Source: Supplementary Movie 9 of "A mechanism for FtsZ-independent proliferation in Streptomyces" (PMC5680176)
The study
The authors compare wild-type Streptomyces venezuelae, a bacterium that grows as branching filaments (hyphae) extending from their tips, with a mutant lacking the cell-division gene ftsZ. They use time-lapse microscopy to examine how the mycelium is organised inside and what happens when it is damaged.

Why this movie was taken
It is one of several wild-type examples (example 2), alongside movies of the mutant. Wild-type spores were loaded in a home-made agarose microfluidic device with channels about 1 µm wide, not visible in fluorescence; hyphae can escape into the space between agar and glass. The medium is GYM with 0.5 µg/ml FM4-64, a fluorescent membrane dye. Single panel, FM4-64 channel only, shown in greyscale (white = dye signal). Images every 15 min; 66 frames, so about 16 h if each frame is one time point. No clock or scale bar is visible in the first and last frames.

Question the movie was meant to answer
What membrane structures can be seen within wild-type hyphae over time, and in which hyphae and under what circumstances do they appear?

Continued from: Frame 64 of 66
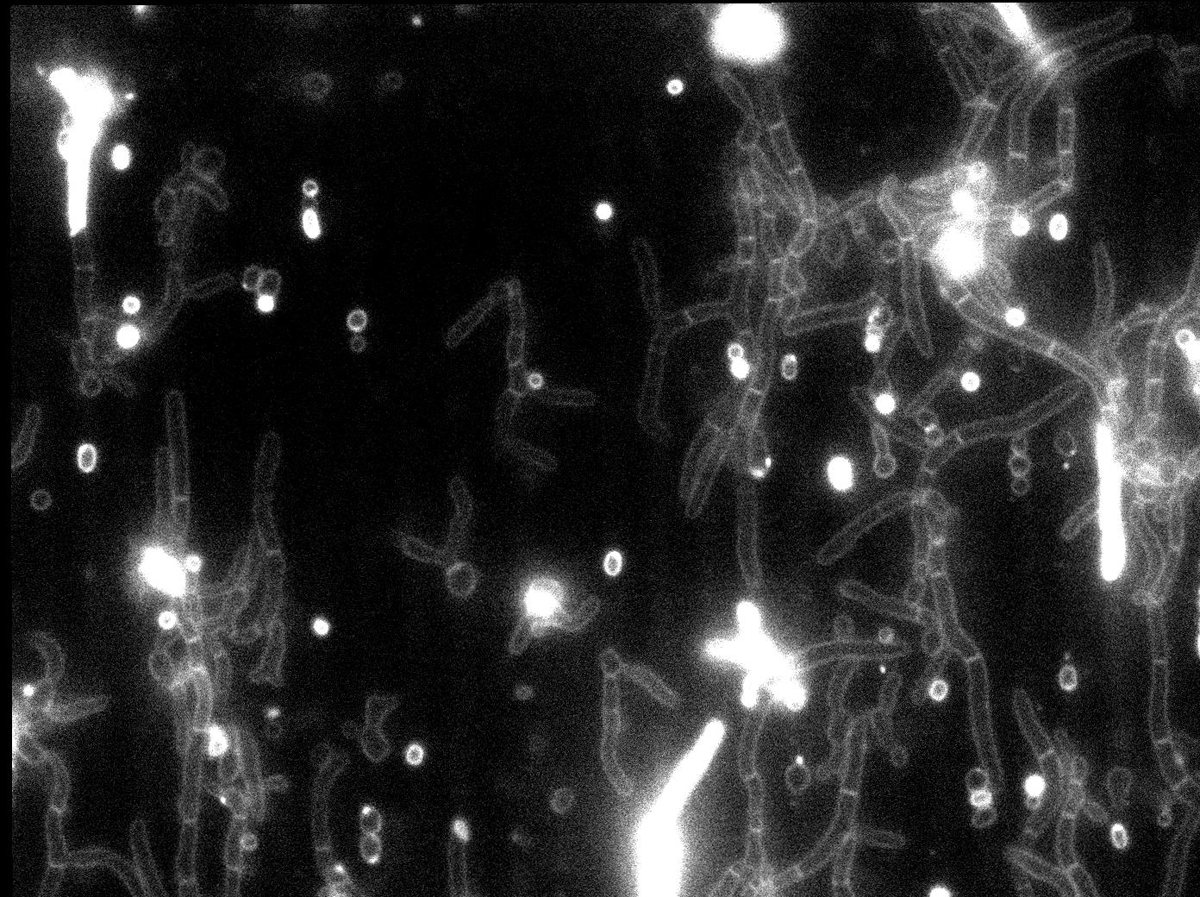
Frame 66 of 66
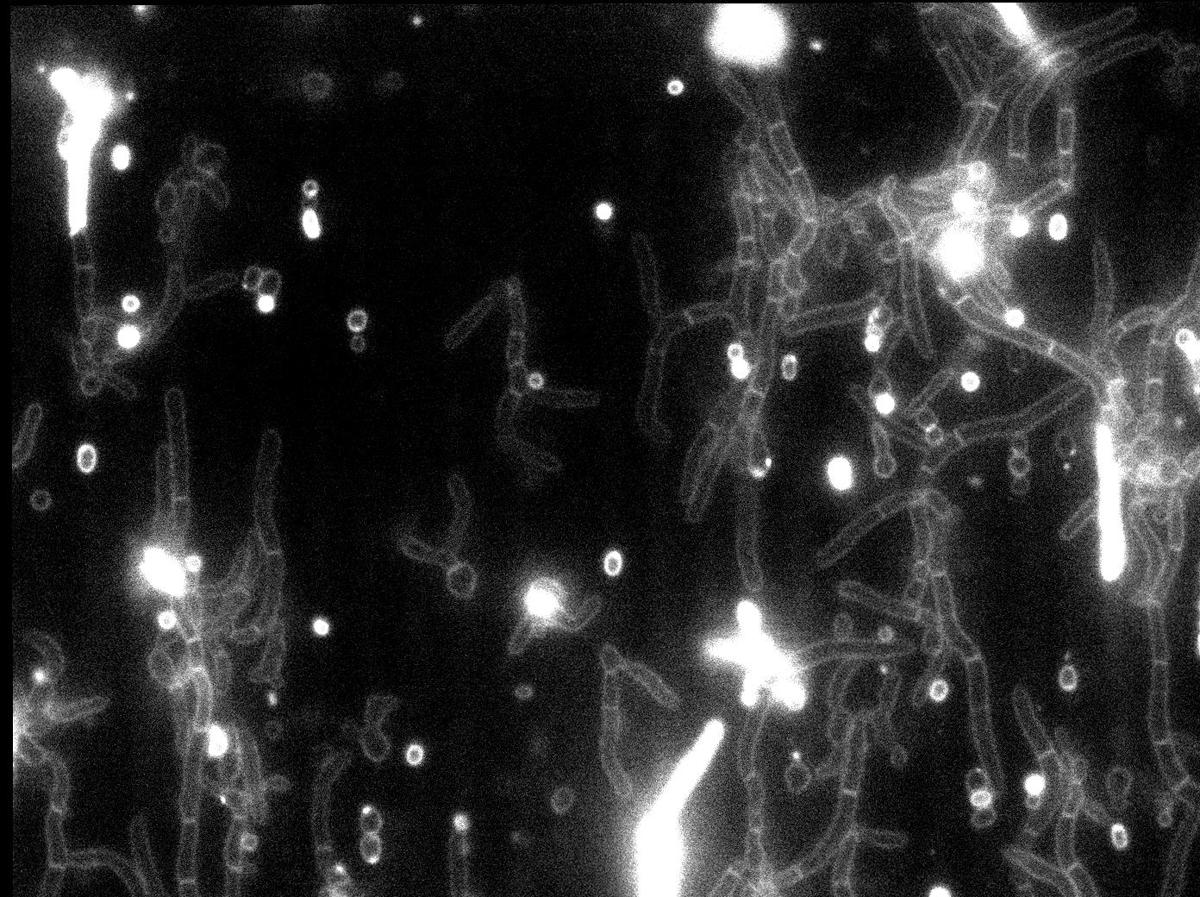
The mycelium changed little over this last half hour: surviving tips advanced slightly, including some of the upward-growing hyphae at left, and I see no new compartment flooding. The hypha touching the lower-centre mass from below, and the one that stopped just short of it from above, are still dark inside. In the L-shaped germling, the hypha behind the flooded part still has its thin outline and cross-walls, so the older seal has outlasted the rupture by about four hours.

Overall, undamaged wild-type hyphae show envelope plus sparse transverse lines well behind growing tips, while intense internal FM4-64 signal appears with sudden failure of single compartments, short stretches of hypha or spores. I called the lines cross-walls, but FM4-64 reports membrane, not wall. Their stability supports that reading, and some of them bounded the flooding sharply, but two were passed by it, so not every line was an effective barrier. The flooding probably reflects dye reaching disorganised inner membrane after rupture. Saturation would hide finer membrane structures there, and the cause of rupture remains unknown.

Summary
*Streptomyces* builds a mycelium by extending hyphal tips, branching, and dividing older hypha with cross-walls, which in wild type need FtsZ. Germination was asynchronous: a few spores had germ tubes at the start, others budded by frame 19 (4.5 h), and some never grew. Tubes lengthened at near-constant width, as tip-confined wall synthesis predicts. A first transverse FM4-64 line formed beside a spore body around frame 15 (3.5 h); more appeared along hyphae by frame 28 (6.75 h) and accumulated behind advancing tips.

From frames 33–36 (8–8.75 h), damage appeared beside growth. Parts of hyphae or cell bodies filled with intense FM4-64 signal, usually within one 15-min step: a germling at lower centre (frame 36), the forked germling's terminal compartment (frame 43, 10.5 h), the L-shaped germling's long arm (frame 50, 12.25 h), a hypha below the lower-centre mass (frame 54, 13.25 h), its neighbour (frame 58) and others by frame 62 (15.25 h). Some tips retracted, probably through turgor loss. In the L-shaped germling an older cross-wall stopped the flooding although a younger line in front of it did not, and the surviving compartment later made a new transverse line. At 16.25 h the mycelium was still alive in most places.

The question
The movie answers this partly. Intact wild-type hyphae show the envelope and sparse transverse lines, probably cross-walls, in older regions behind tips (frames 28, 37, 55, 66). FM4-64 lines have been used as a proxy for cross-walls in this species (PMC8748795). I saw no convincing large internal membrane structures in intact hyphae. Intense internal signal appears in compartments or spores that suddenly fail, and ends sharply at or near a cross-wall in the L-shaped and forked germlings (frames 43, 50, 66). So internal membrane signal accompanies probable damage, not normal growth. Two companion movies fit this: in another wild-type example (Movie 10) septate hyphae grew for about 18 h and I found no abrupt flooding, while in an ftsZ mutant (Movie 5) I saw no transverse lines and bright signal spread through almost the whole microcolony within about 3 h. However, saturation hides its architecture, and FM4-64 alone cannot separate true membrane assemblies from dye entering a dead cell, or a cross-wall from a wall-less cross-membrane, a structure reported in other Streptomyces (PMC4909990). Whether membrane changes precede or follow rupture remains open.

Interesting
1. Flooding passed a young transverse line in the L-shaped germling and stopped at an older one; below the lower-centre mass it also passed a line. A new septum may need time to close, or neighbouring compartments may fail together. Cross-walls have been argued to be somewhat permeable (PMC4909990). Confidence is moderate for the observation and low for the cause. Cutting one compartment by laser at known times after septum formation, with a cytoplasmic reporter in the next, would test this.

2. Survivors stayed active: the forked germling's branch near its cross-wall kept lengthening, and the L-shaped germling's sealed compartment formed a new transverse line about 3 h after its neighbour flooded. I am fairly confident of the survival but not of any response to damage, since septation and branching were going on anyway. Tracking DivIVA-GFP after targeted damage, with undamaged controls, would show whether new tips form in response.

3. One hypha flooded within about an hour of reaching the lower-centre mass, and a hypha alongside it an hour later, while another that had touched the mass from below for hours stayed intact. Debris may release lytic factors that harm only some compartments, or the timing may be coincidence. Confidence is low. Placing lysed hyphae beside healthy ones, with a cytoplasmic reporter and a membrane-impermeant DNA dye, would measure rupture rates and order of events.

